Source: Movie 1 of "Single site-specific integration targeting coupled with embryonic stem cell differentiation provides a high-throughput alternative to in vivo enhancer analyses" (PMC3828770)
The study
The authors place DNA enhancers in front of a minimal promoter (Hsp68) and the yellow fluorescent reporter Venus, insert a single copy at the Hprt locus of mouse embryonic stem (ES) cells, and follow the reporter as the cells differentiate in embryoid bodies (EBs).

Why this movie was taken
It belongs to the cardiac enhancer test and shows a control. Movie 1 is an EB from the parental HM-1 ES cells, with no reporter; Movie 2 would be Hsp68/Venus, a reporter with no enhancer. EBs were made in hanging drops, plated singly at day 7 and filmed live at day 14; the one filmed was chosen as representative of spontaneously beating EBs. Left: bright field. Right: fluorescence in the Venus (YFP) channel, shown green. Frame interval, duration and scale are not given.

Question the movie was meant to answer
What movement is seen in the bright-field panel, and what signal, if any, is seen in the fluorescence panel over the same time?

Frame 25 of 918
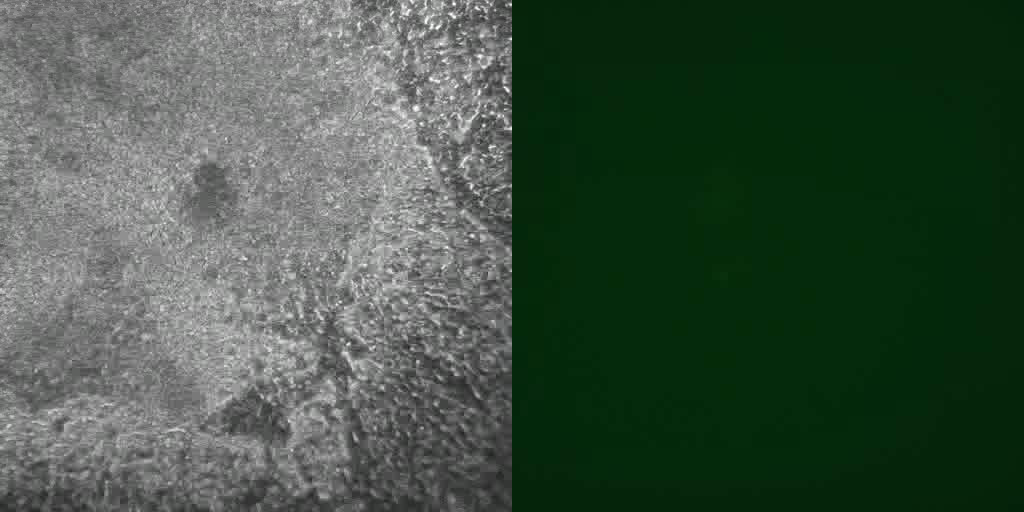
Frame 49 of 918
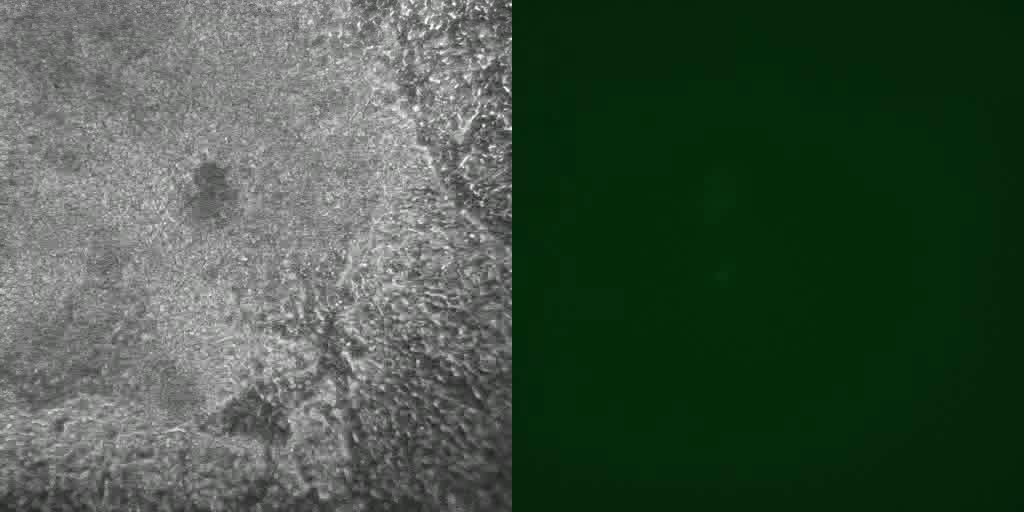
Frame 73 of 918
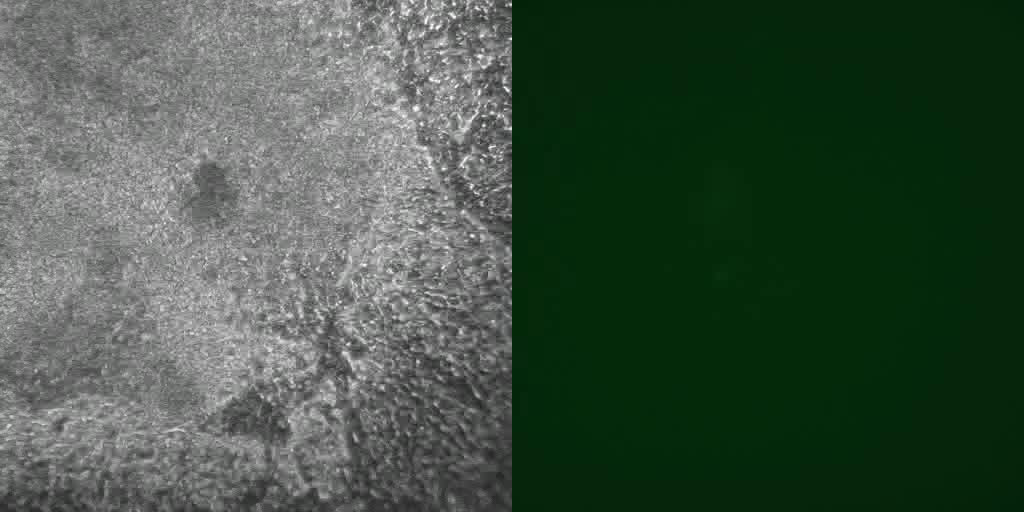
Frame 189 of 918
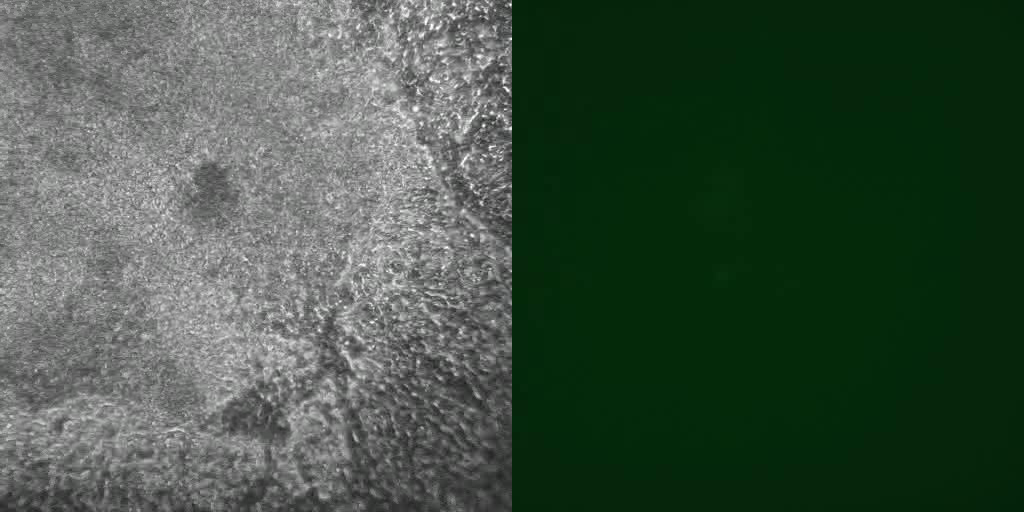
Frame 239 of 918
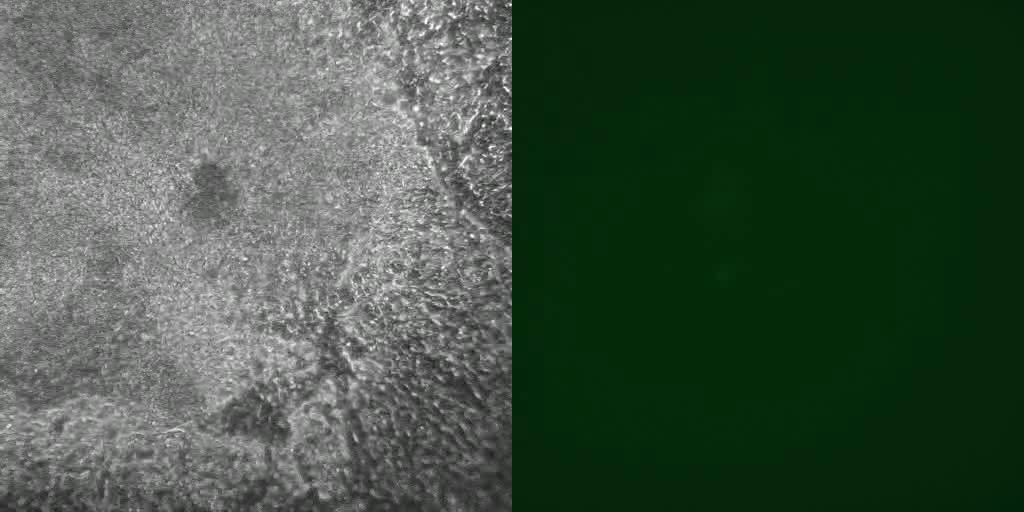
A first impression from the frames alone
Stroboscopic ordering suggests the far end of the strip leads each beat and the sheet and junction side lag. Seen in frames (as logged in the notes, not remeasured): different beats catch different parts displaced. Inference: with the apparent period of about 8 frames and about 3 frames per recorded image, contractions caught 9 frames apart sample about one eighth of a beat later, and those caught 15 frames apart about one eighth earlier. Read this way, many of the images line up in one order. Frame 553 shows the far end displaced, and 562 and 571 the sheet. Frame 733 shows the far end, then 742 and 751 both sides. Frame 22 shows both, then 31 the sheet. Frame 259 shows both, then 268 the sheet. In the backward steps, 439 shows the sheet then 454 both, and 703 the sheet then 718 both. A wave of excitation or shortening starting near the far end would give this. Late frames 889, 904 and 913 do not fit neatly. If the true beat is faster and aliased, the order could be reversed. Uneven relaxation is an alternative to conduction. The notes treated the order as unreadable, so this is a new, testable use of the movie.

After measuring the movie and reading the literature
Beating heart-cell patch contracts in a fixed sequence
In one filmed stem-cell clump, parts of the beating patch shorten one after another in the same order, but a small dark pocket at the bottom moves just before the far upper end and the middle shortens last, so it is not a simple wave from the far end.

Two things must be said first. The fold cannot by itself tell forward time from its mirror alias, and without voltage or calcium the cause of any delay is untested. What follows concerns one embryoid body.

Each beat lasts only about 2.6 recorded images, so no beat can be followed directly. The first reader proposed using the slippage between camera and beat as a stroboscope. That works. Every image is held for three file frames, and upper strip plotted against the sheets forms one closed loop rather than a line; all six of the reader's sequences lie on it in order. Images three apart step forward in 52 of 58 cases and images five apart backward in 63 of 72. This holds in each third and in the late frames the reader thought did not fit. Folded, the lower sheet lags the strip by 0.04 beat and the middle sheet by 0.09.

The direction of time rests on a slow enough beat and, separately, on twitch shape. The strip and sheets rise faster than they fall, as do 286 of 326 moving blocks; 34 blocks and the ridge region do the opposite. I put forward time at about 0.88.

The far-end wave fails. A pocket at the dark triangle, on the lower junction side, shortens first: 11 images show only the pocket shortened and none shows only the strip. In all 19 rising images the pocket is ahead, and after all 11 pocket-only images the strip is displaced three images later. Raw difference images show it too. Its lead is 0.045 beat overall, though only 0.022 in the middle third. Shortening then appears in the strip, the ridge and lower sheet, and last at the centre. It closes in on the middle from both ends. A centre-outward camera readout does not explain this, because timing is flat within the strip and differs along single rows.

Whether the delays are electrical is unknown. The middle is first moved slightly the wrong way and the centre slightly stretched, so towing matters. In human cardiomyocyte sheets with electrodes, contraction began at several sites although excitation ran one way (PMC7511828). Mechanical order is therefore not conduction order.

Two of three other movies show ordered onset differences, each with its own pattern; movie 2 would not fold. The source paper reports only whether EBs beat and glow. Staggered beating is known in kind. What is left as new is this one order, with the dark pocket as a possible lead site that high-speed calcium or voltage imaging could test.

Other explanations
1. Time-reversed alias (0.616 or similar): equal fit; twitch asymmetry against it; 0.1. 2. Mechanics: neighbours tow or stretch the middle, or regions differ in contraction speed. For: M first moves slightly backward (about -0.12), centre strain dips slightly negative while the pocket shortens, and PMC7511828 shows contraction starting at several sites under one-way excitation. Against: the centre later shortens by 2.4% itself. As main cause 0.45; cannot be separated from conduction here. 3. Uneven relaxation alone: rises are shifted as well as falls (M 0.090 and 0.101); under 0.05. 4. Centre-outward camera readout making edges look early: onset is flat to 0.007 beat over y0-144, and single rows differ (y208: x208 0.116, x272 0.015; y416: x240 -0.032, x128 0.058); under 0.05. 5. Codec or duplicate frames: hold pattern resolved, raw difference images show pocket alone, then pocket plus strip, held-out rest shows no such pattern; under 0.03. 6. Independent pacemakers: one closed loop, order kept in all thirds; under 0.05.

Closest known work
Nearest opened: PMC7511828 (passages): motion vectors plus field potentials in hiPSC-cardiomyocyte sheets; excitation spread one way, contraction began at several sites not matching electrical order, centre perhaps passively stretched. Same in kind: several early sites and a distinct centre, seen label-free. Differs: human monolayer with electrodes. Left as new: only the specific order in this day-14 mouse EB (pocket, strip, sheets, centre). PMC4710702 (passages): regional calcium synchronisation in iPS-cardiomyocyte clusters; different readout. PMC8633008 (passages): mouse EB video with 12 tracked markers for rate, contractility and force; passages seen give no regional order. PMC5805275, PMC3984432 (not opened): video contraction methods. PMC5357808 (not opened): retrospective gating of undersampled hearts.

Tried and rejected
Single wave from far end to junction: rejected (11 pocket-only against 0 strip-only images; centre last). Other periods: with tight jitter 0.192, 0.30 and 0.128 had scored above 0.384; refitted at looser jitter 0.02 and 0.03, 0.384 with one beat per cycle is best (-405 and -395, against -414 and -452 for the next, 0.192, which holds two beats per cycle). The margin at 0.02 is small. Phase-dispersion search preferred 0.125, one third of 0.375, and ignores drift. Against or untidy: step test fails in 6 of 58 and 9 of 72 pairs; pocket lead falls to 0.022 in the middle third; of the first five pocket-only images checked, one had the strip still at rest 8 images later and two had the strip at rest 5 images earlier, so beat intervals wander; phase residual drifts about 0.5 beat in the last 45 images; movie 2 would not fold. No speed is given: no scale or frame interval.

